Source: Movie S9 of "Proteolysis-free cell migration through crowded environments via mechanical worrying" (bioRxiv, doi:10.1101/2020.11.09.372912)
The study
The authors film rounded, blebbing cells, mainly melanoma cells in soft 3D collagen, and use inhibitors and light-controlled proteins to ask how signalling and actin relate to blebs (rounded bulges of the cell surface).

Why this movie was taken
It is a test of local, light-driven Rac1 signalling. The cell is a mouse embryonic fibroblast from the fraction that blebs at baseline, expressing mCherry-PA-Rac1, a photoactivatable Rac1. The grey signal is mCherry, showing where this construct is; it does not report Rac1 activity. Each frame is a single confocal optical section (the figure legend says spinning disk; the methods describe a Zeiss LSM780 with 488 nm activation through its FRAP module). One panel. A red circle, when shown, marks the place and time of photoactivation; it is absent from the first and last frames. The printed clock runs from 00:00 to 30:10 (min:s) over 363 frames, so about 5 s apart. Scale bar 10 µm.

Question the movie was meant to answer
Do the blebs inside or outside the illuminated region change in any way before, during or after local Rac1 photoactivation?

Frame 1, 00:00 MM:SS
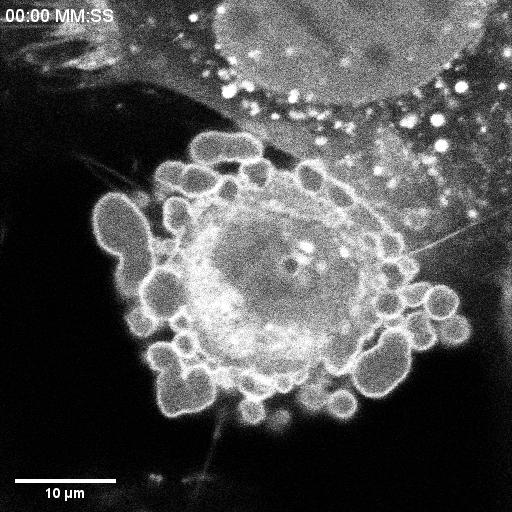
The rounded fibroblast is in a blebbing state before photoactivation. Blebs cover nearly its whole circumference, from buds about 2 µm across to large, lobed bulges of 6-10 µm, with no obvious single leading side. In blebbing cells generally, actomyosin contraction pressurises the cytoplasm. Where membrane detaches from the cortex, or the cortex breaks, cytoplasm inflates a bulge, and actin then normally reassembles beneath the membrane and can pull it back. One frame cannot show which blebs are growing or retracting. The lobed ones may be blebs that budded from earlier blebs, and those that look detached probably connect outside this optical section.

mCherry-PA-Rac1 outlines each bleb and also fills its lumen, as expected for a lipid-anchored GTPase with a cytosolic pool. A brighter crescent beside the dimmer, probably nuclear, centre suggests construct on internal membranes. The neighbouring cell, with its large nucleus and bright puncta, is spread out; thin fibres running from the rounded cell may be retraction fibres.

In the dark, the LOV domain blocks Rac1 from binding effectors; blue light relieves this reversibly. Active Rac1 typically drives branched actin assembly through WAVE and Arp2/3. The test is whether switching it on locally alters blebs there, or elsewhere.

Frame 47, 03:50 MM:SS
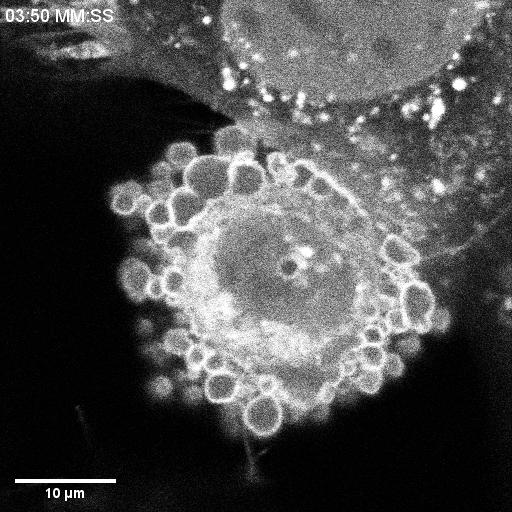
The fibroblast keeps blebbing around its free edge, with no photoactivation mark yet, so this interval sets the baseline. Turnover is fast: few blebs can be matched across about 40 s, and the large lobed ones seen at the start are gone by about 01:15. A large lobed bulge appears on the side away from the perinuclear crescent by 02:35 and has shrunk by 03:50. Along the lower edge, big blebs give way to a row of small ones by 03:10. The blebs now are mostly smaller than at 00:00, but large ones came and went in between, so this is not a trend.

The nucleus and cell body stay put, so blebbing is not moving the cell. Contractile pressure probably keeps inflating new blebs while reassembled cortex pulls old ones back, though actin and myosin are not labelled. Blebs are sparser and flatter against the neighbour, perhaps because contact restrains them. Any Rac1 effect must therefore outlast this normal turnover and differ from unilluminated edges.

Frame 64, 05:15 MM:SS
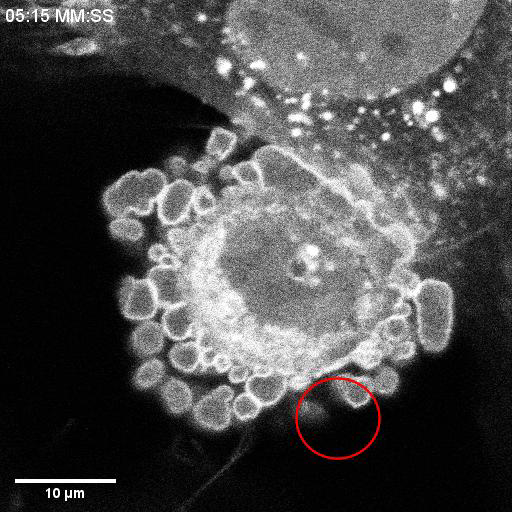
The fibroblast goes through another full round of large-bleb growth and collapse, then local photoactivation begins. On the perinuclear-crescent side, a bleb about 10 µm long and 6 µm wide inflates between 04:05 and 04:20. It is still large, though already narrowing, at 04:45, then by 05:00 has shrunk to a small, wrinkled remnant. Such rapid filling fits pressure-driven flow into weakly attached membrane; the pause and crumpled collapse fit cortex reassembling and contracting, though neither is labelled. Blebs next to it swell as it shrinks, perhaps taking up displaced cytoplasm.

The light mark first appears at 05:05. The whole cell edge changes far more between 05:00 and 05:05 than in any earlier 5 s step, about as much as it normally does over 40 s or longer, so recording probably paused while activation was set up and this transition is not timed. The mark mostly covers medium, catching one sharp bleb, a faint out-of-plane one and little of the cell body. The adjoining edge is nearly bare where blebs crowded at 05:00, and a new elongated bleb and a broad bulge against the neighbour have appeared; ordinary turnover during the pause could explain all three. Contact therefore does not prevent inflation. No Rac1 effect can be claimed yet.

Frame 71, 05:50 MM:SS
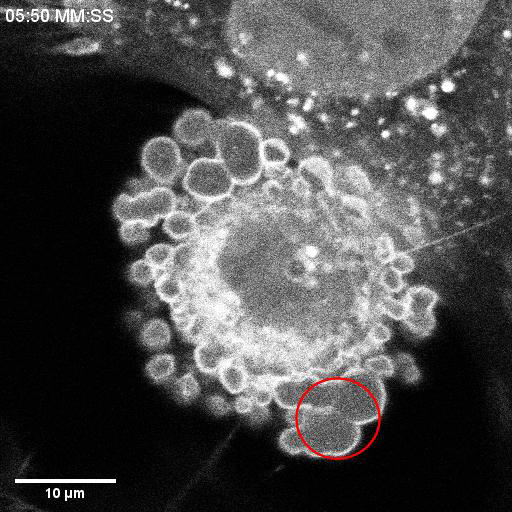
The fibroblast now inflates a large cluster of blebs where PA-Rac1 is being photoactivated. Small rounded blebs appear and multiply there from 05:20 to 05:30. By 05:40 a broad bleb lifts from the formerly bare edge, and by 05:50 the lobes span about 11 µm, filling the lit area and passing its borders. Their smooth outlines and evenly filled lumens fit pressure-driven cytoplasmic flow rather than the thin, ruffled sheet Rac1 often drives. Active Rac1 might locally loosen the cortex or its hold on the membrane, but neither is labelled.

The timing and place fit a Rac1 response, yet the size and speed resemble the baseline bleb at 04:05-04:20. Unlit membrane near the neighbour also inflates blebs of 4-6 µm, while the bulge against the neighbour breaks into small blebs and the elongated bleb crumples. Displaced cytoplasm could therefore contribute. What would distinguish a Rac1 effect is large blebs persisting or recurring at the lit site.

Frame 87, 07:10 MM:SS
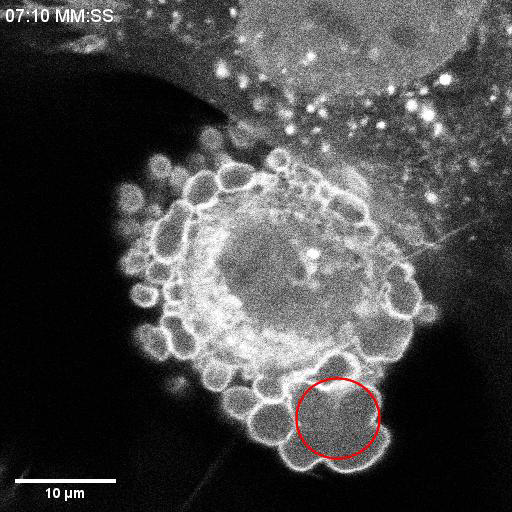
The fibroblast keeps re-inflating large blebs at the photoactivated site, so the activity there is no longer a single burst. The first lobes partly shrink by 06:15 while a bleb of about 6 µm swells just beside the light. By 06:30 that neighbour has shrunk and two large blebs occupy the lit area, one extending well past its border. They stay large but change shape to 06:55, and by 07:10 the cleft between them has mostly gone, leaving a chamber about 8 µm across with lobes budding beyond it. The lobes may have joined through a widening opening, or the section may now cut a shared lumen.

Meanwhile the large unlit blebs near the neighbouring cell shrink, although blebs up to about 5 µm still form elsewhere. Repeated large blebs strengthen the case for a local Rac1 response. How Rac1 would do this is open: a weaker cortex or membrane attachment is one possibility, and branched actin that enlarges or supports growing blebs is another. In Walker carcinoma cells raised Rac1 activity reduces blebs, whereas photoactivated Rac1 can set the blebbing front in zebrafish germ cells (PMC9337749). Lumens remain smooth and organelle-poor, fitting cytoplasmic inflow. Spread past the lit border could reflect diffusing active Rac1 or shared pressure. Recovery after light-off remains untested.

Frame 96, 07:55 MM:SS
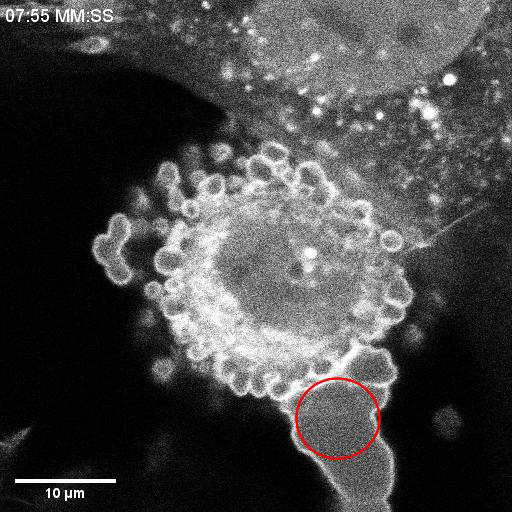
The fibroblast turns its lit bleb cluster into one long protrusion. The separate lobes beyond the chamber merge into a single smooth front by about 07:25-07:30. The front then elongates outward as a tube about 6-8 µm wide, and its tip leaves the field by 07:55, making it at least 13 µm long. The site has now stayed inflated far longer than the baseline bleb that collapsed by 05:00, which strengthens the case for a Rac1 effect. The smooth outline and uniform lumen still fit pressure-driven flow, though actin helping to shape or support the tube cannot be excluded.

Most unlit blebs meanwhile become smaller: those beside the light shrink to a row of about 2 µm, and the large bleb nearer the neighbouring cell collapses. Cytoplasm and pressure probably drain into the lit protrusion. Unlit blebbing does not stop, however, and a lobed chain about 7 µm long enters the section on the opposite side.

PA-Rac1-labelled membrane lines the protrusion's base, so its opening to the cell body probably lies above or below this section.

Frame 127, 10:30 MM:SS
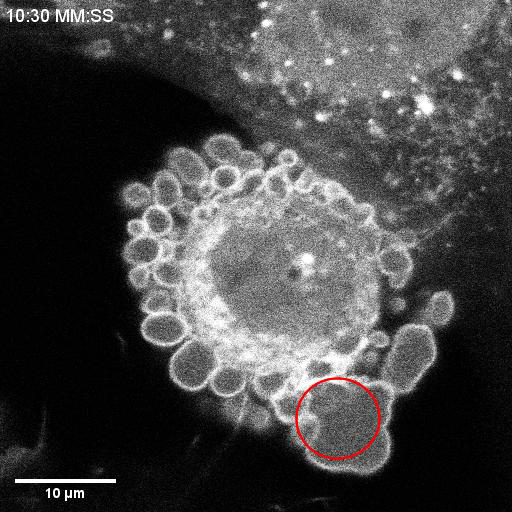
The fibroblast keeps the photoactivated site inflated but not in a fixed shape: only the basal chamber lasts, while what extends from it turns over. The tube shortens after 07:55 and is gone by 08:20. As it retracts, an unlit bleb about 6-7 µm across appears just beside the light at 08:15, fitting a quick transfer of cytoplasm to the flank. Several lobes form at the site by 08:45, and a narrower tube leaves the field by 09:10. That tube is gone by 09:40, and by 10:30 a chamber about 8-9 µm across remains. Large baseline blebs lasted roughly a minute, so this persistence strengthens the case for a local Rac1 effect. Incomplete membrane partitions inside fit lobes opening into one another, with cortex perhaps reassembling in places but failing to retract the whole.

Unlit blebs are mostly small at 09:10-09:40, then enlarge to about 5 µm on the opposite side by 10:20-10:30, so blebbing elsewhere is not lastingly suppressed. Cytoplasm returning from the shortened tube may contribute, though the delay after 09:40 weakens a simple exchange. PA-Rac1 brightens at the chamber's neck from 09:40, probably through folded membrane or local recruitment; it does not report activity.

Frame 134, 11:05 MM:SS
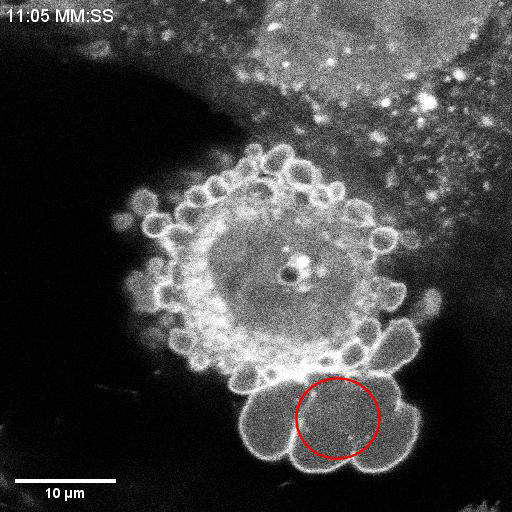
The fibroblast expands the photoactivated site by budding new blebs from and beside the lasting chamber, so the cluster widens from about 11 to 18 µm. A lobe swells on one flank by 10:40, and one about 8 µm long fills the other by 10:50. The outer front, briefly indented, then bulges, and another lobe grows from a small bud at 11:00 to about 6 µm by 11:05. Bursts this fast fit pressure-driven inflow at successive weak points. Faint, broken PA-Rac1-labelled walls between lobes suggest former bleb boundaries opening into a shared space.

Blebs on the opposite side shrink over the same period, from up to about 5 µm to mostly 2-3 µm, and large blebs flanking the cluster also shrink. This closer timing again supports volume draining toward the lit side, where active Rac1 probably favours bleb growth, whether by weakening the cortex or by building branched actin; neither is labelled. Small unlit blebs persist, so contractile pressure is not lost. A dark, vacuole-like compartment near the bright central puncta enlarges to about 2 µm; its link to Rac1 is unknown.

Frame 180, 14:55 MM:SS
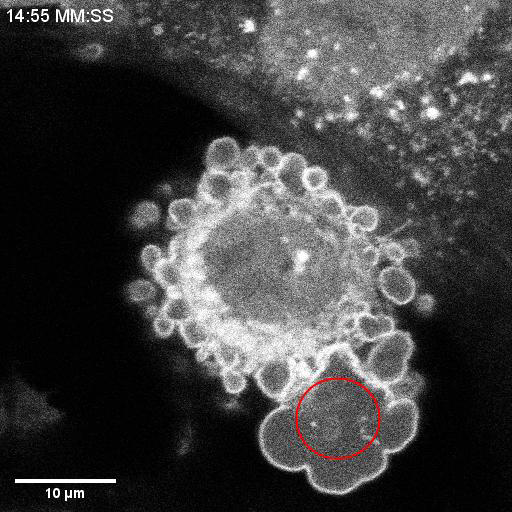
The fibroblast holds a chamber open at the photoactivated site for nearly four more minutes while the lobes around it keep inflating and collapsing. One flank lobe shrinks by 11:45, and a broad outward lobe dominates at 12:20, stays large to about 12:40 and is almost gone by 13:00. New outward lobes follow at 13:40, and by 14:55 three wide lobes surround the chamber. Cortex can therefore probably still retract individual lobes, but fails to close their shared base. This persistence remains the strongest sign of a local Rac1 effect.

Unlit blebs stay mostly 2-4 µm, with two clear exceptions. On the opposite side a two-lobed chain of roughly 8 µm bursts out at 12:35-12:40, while the outward lobe is still full, so it cannot simply be fed by that lobe's collapse. Beside the light, a longer chain appears only at 12:45-12:50 as the outward lobe retracts, which does fit exchange of cytoplasm through shared pressure. The opposite chain breaks down from about 13:05, before the lit side refills, and the one beside the light shrinks by 13:40 as new outward lobes swell.

PA-Rac1-rich membrane still lines the neck, and a pocket now reaches toward the cell body. Faint puncta inside the chamber suggest some membrane or vesicles have entered. The vacuole-like compartment becomes smaller and fainter, or partly leaves the section, while the chamber persists, so the two appear unlinked.

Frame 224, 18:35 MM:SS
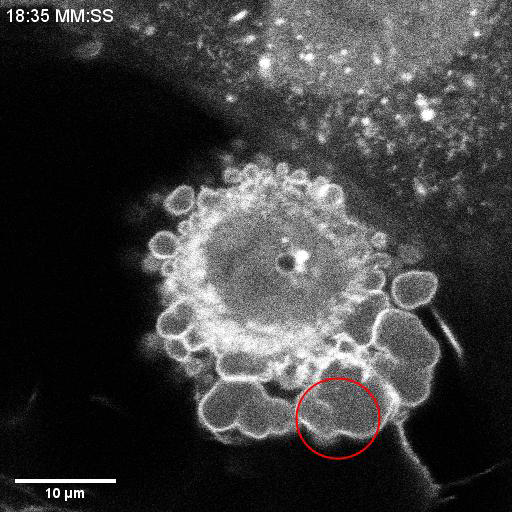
The fibroblast keeps the base of the photoactivated site inflated while cycling through its biggest changes so far. By 16:10 the chamber and its side lobes share a lumen about 20 µm wide, notched by a cleft. That front then breaks up: one flank shrinks with a scalloped edge, and a third tube, wider than the earlier two at about 9-10 µm, leaves the field by 17:20. By 18:00 the tube is gone, leaving a smaller chamber crossed by bright, probably folded membrane, which fits a contracting cortex gathering excess surface. The base survives, supporting a lasting local change.

An unlit bleb beside the site alternates with it, large at 15:30 and 16:45 but crumpled at 16:10 and 17:20, again suggesting cytoplasmic exchange. At 18:00 both are small, so volume must also return to the body or leave this section. By 18:35 blebs nearly 10 µm long flank the chamber outside the light, perhaps through spreading active Rac1 or pressure.

A thin PA-Rac1-labelled strand reaches the lit front from outside at 15:25-15:40, and the cleft forms where it meets the membrane by 15:45. Because it precedes this tube, it is not simply the tube's remnant: an older tether, a retraction fibre or a process of another cell could equally hold the membrane back. More strands lie beyond the site once the tube has gone. The vacuole-like compartment is clear again.

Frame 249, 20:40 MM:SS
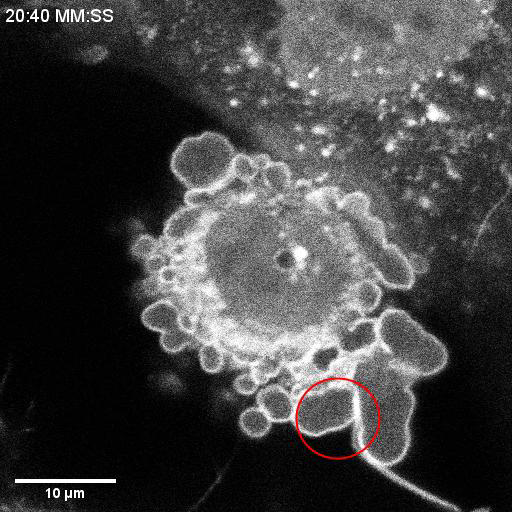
The fibroblast fills the photoactivated chamber once more, then lets it shrink while volume appears elsewhere. By 18:55 its lobes merge into a smooth chamber about 11 µm across that pushes past the light's outer border, while the big flank blebs shrink. It stays large at 19:15, then its front draws back over the next minute to a lobe about 6 by 5 µm at 20:40. Lit membrane can therefore still retract, so active Rac1 probably biases it towards inflation without abolishing cortical recovery.

Unlit blebs enlarge around this retraction: flank lobes swell on both sides by about 19:20-19:30, while the chamber is still about 10 µm across, then a 6 µm bleb on the opposite side by 20:20 and an elongated one squeezed along the neighbour by 20:40. The later blebs fit redistributed cytoplasm, but the flank lobes begin too early to be filled by the chamber's collapse alone. Large blebbing is plainly not confined to the light.

From about 19:30 a PA-Rac1-rich crease, continuous with the outer strand, separates the chamber from the lobe on one flank, which is about 11 µm long by 20:40. The strand stays attached throughout, so it may anchor the membrane and keep the two lobes apart, whether it is a tether of this cell or a process from another.

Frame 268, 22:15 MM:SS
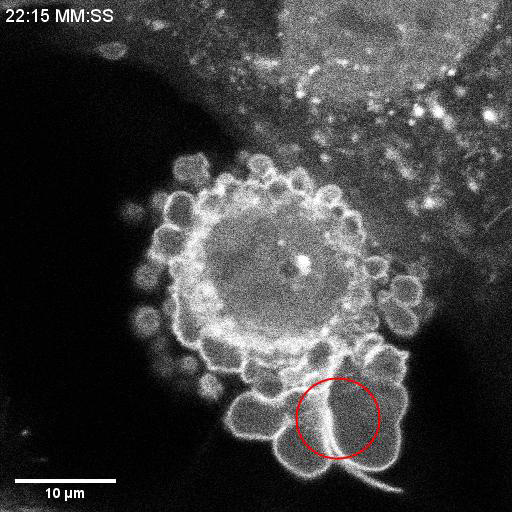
The fibroblast refills the photoactivated site on both sides of the PA-Rac1-rich crease, rather than continuing the retraction seen at 20:40. The lit chamber expands again by 20:55, as the large bleb on the opposite side and the elongated one along the neighbour collapse. It crumples by 21:30 while the flank lobe swells and opens into the adjoining bleb, making a lumen about 12 by 8 µm. From 21:45 the first side re-inflates without the second collapsing, so exchange across the crease cannot be the whole explanation; cytoplasm probably also enters from the body. By 22:15 the cluster spans about 18 µm and unlit blebs are mostly 2-4 µm.

The crease shifts about 3 µm, bringing the former flank lobe into most of the lit area. Its outer strand shortens by 21:30 and appears to end freely, weakening my anchored-tether reading: it may have detached and retracted, or left the section. Repeated refilling still fits locally weakened cortex or membrane attachment, though neither is labelled.

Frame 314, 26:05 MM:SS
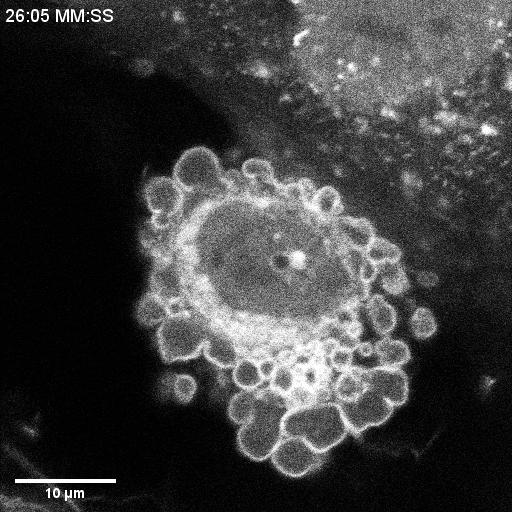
The fibroblast keeps a large lit bleb up to the last illuminated frame, and after light-off the site is divided, an early hint that the chamber depends on local active Rac1. Under light, the PA-Rac1-rich crease shortens to a free-ended hook by 23:30, so the lumens it separated appear to join. They form an outward lobe by 24:10 and a broad chamber at 24:50, when unlit blebs of about 6 µm also swell outside the light.

The light mark is last seen at 25:05. Between 25:05 and 25:10 the whole cell edge changes as much as it usually does over a minute or more, so recording probably paused here and the moment of change at the site is lost. At 25:10 three side-by-side lobes occupy it. Small blebs or membrane folds, brightly outlined, crowd its neck by 25:35 and still do at 26:05. Cortex probably reassembles and contracts there, gathering excess membrane; PA-Rac1's LOV domain reverts in the dark with a listed lifetime of 43 s (PMC4428443).

Recovery is incomplete: outer lobes of 4-6 µm remain, and the cluster still spans about 18 µm. Lobes also divided under light, so only continued loss of large blebs would establish reversal. Blebs of 4-5 µm on the opposite side show that blebbing persists and may receive returning cytoplasm.

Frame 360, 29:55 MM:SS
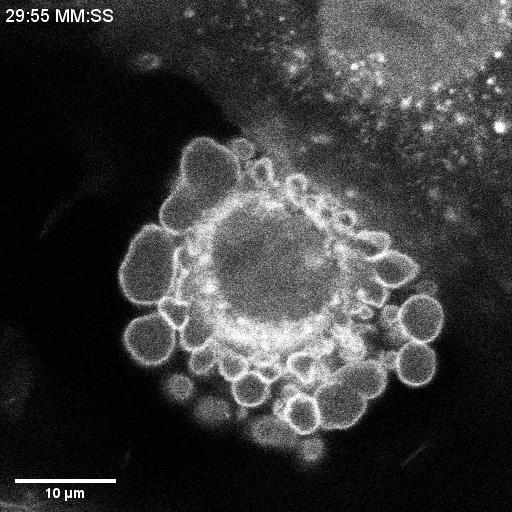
The fibroblast returns to blebbing around its whole circumference after photoactivation, and the broad chamber does not re-form over more than four and a half minutes. At the formerly lit site, the outer lobes shrink by 27:20 to small blebs and a detached-looking remnant. Blebs of about 5-6 µm and two-lobed ones up to about 9 µm then return, but they stay separate. PA-Rac1-rich small blebs or folds crowd the neck until 29:15 and thin by 29:55, fitting cortex that reassembles and takes up the excess membrane. Recovery is only partial: bleb area in this sector falls from about 100 to 83 µm², against about 119 µm² on average under light, but stays well above the 48 µm² seen before it.

Large blebs now appear in turn elsewhere: beside the site at 27:20, an elongated one on the other flank at 28:40, one about 10 by 7 µm on the perinuclear-crescent side at 29:30, and a chain about 11 µm long on the opposite side at 29:55. The dominance of one site has therefore faded, as expected if active Rac1 locally favoured inflation while contractile pressure persisted throughout.

The nuclear profile changes and its bright spot disappears by 28:40, so the section may have shifted and could miss part of the old chamber. One cell without a light-only control supports reversibility but cannot prove it.

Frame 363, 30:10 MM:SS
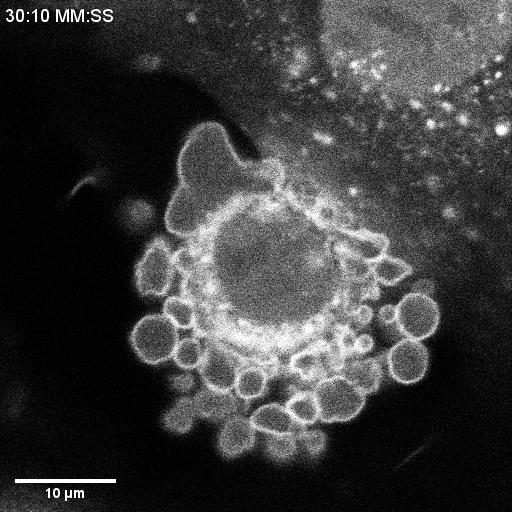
The fibroblast ends the movie blebbing around its free edge, with its largest inflation now opposite the formerly lit site. There the two-lobed chain lengthens along the neighbour. Its lumen joins the small blebs at the contact, opening by 30:10 into a smooth bulge about 11 µm across, as expected if pressure peels membrane from cortex along the base. Meanwhile the bleb beside it crumples from about 8 to 5.5 µm long, probably pulled in by reassembled cortex, and may feed cytoplasm to its neighbours. Along the perinuclear-crescent side, a bleb about 4 µm across fills within 5 s and others enter the section.

At the formerly lit site, one lobe of the 9 µm pair shrinks or leaves focus while the other stays about 5 µm; no shared chamber returns. Unlit membrane can therefore make a chamber-sized bulge, so size alone does not identify a Rac1 effect. What set illumination apart was roughly 19 minutes of recurrent inflation at one place, which faded afterwards. This fits local Rac1 activity favouring larger blebs, with cortical weakening still inferred.

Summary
The fibroblast is a pressurised cell. Actomyosin contraction probably drives cytoplasm into weakly supported membrane, and reassembled cortex then retracts the bleb. mCherry-PA-Rac1 shows membrane and lumens, while actin, myosin and Rac1 activity go unseen.

- Before light (00:00-05:00): Blebs of 2-10 µm turned over around the free edge; one large bleb filled and collapsed in under a minute.
- Under light (05:05-25:05): Large blebs filled the lit site by 05:50 and opened into a shared chamber by 07:10. Its base stayed inflated through many cycles, while outward lobes and three tubes came and went (07:55, 09:10, 17:20). The cluster reached 18-20 µm (11:05, 16:10). Lit membrane could still retract (20:40), then refilled (22:15). Unlit blebbing continued, often with smaller blebs.
- After light: Separate lobes occupied the site at 25:10 and small folds crowded its neck by 26:05. Separate blebs followed, and by 30:10 the largest bulge lay on the opposite side. The cell body moved by no more than about 1 µm throughout.

The cell changes abruptly at both light switches, so recording probably paused there and the exact onset and offset delays are unknown.

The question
Yes, blebs inside the lit region changed. Bleb area in the lit sector averaged about 48 µm² before light, 119 µm² during it and 84 µm² in the last two minutes. Its widest open lumen was typically about 3 µm before, 6 µm during and 4.4 µm after. Larger, merged blebs recurred at this one site for about 19 minutes (05:50, 07:10, 11:05, 16:10, 22:15), and no shared chamber returned afterwards (25:10-30:10).

Outside, blebs persisted, with lumens mostly 3-4 µm wide throughout. Area on the flank toward the perinuclear crescent fell from about 80 to 59 µm² during light and partly recovered. Large unlit blebs still formed, especially beside the light (12:50, 18:35), and again around the cell after it.

The movie answers clearly that blebs at this site grew larger during illumination, but only partly whether Rac1 caused it. It shows one cell without a light-only control, and unlit membrane made a similar bulge at 30:10. Partial reversal is supported, not proven.

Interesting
1. Smooth inflation without obvious ruffles. The lit site made smooth, cytoplasm-filled lobes (07:10, 11:05). Active Rac1 may enlarge blebs through branched actin, the route this study proposes for PI3K in melanoma cells, or by weakening cortex or its attachment. Context matters: raised Rac1 activity reduces blebs in Walker cells (PMC9337749), and PA-Rac1 at the tip of a confined melanoma leader bleb makes it retract, whereas the light-insensitive C450A control does not (PMC13364714). I am confident of the shape, not the mechanism. Test: image F-actin, myosin and ezrin during activation, with CK-666 and C450A.

2. Apparent volume exchange between distant blebs. Unlit blebs sometimes shrank as the lit site grew (11:05), and a flank bleb filled as its tube retracted (08:15). Overall the coupling is weak: after slow trends are removed, lit and unlit bleb areas correlate at about -0.3, the same as before light. It also fails at times: an opposite chain burst out while the lit lobe was full (12:35). My confidence is low to moderate, because one section misses volume. Test: measure bleb volumes in fast 3D and cross-correlate them.

3. A PA-Rac1-rich crease and strand. A strand met the lit front at 15:40, just before a cleft formed there. From about 19:30 a bright crease continuous with a strand divided the lumens; by 23:30 it was a free-ended hook. It could be folded membrane held by a tether, residual cortex, or another cell's process pressing in. My confidence in any one is low. Test: membrane dye, F-actin and 3D imaging, with laser cutting of the strand.

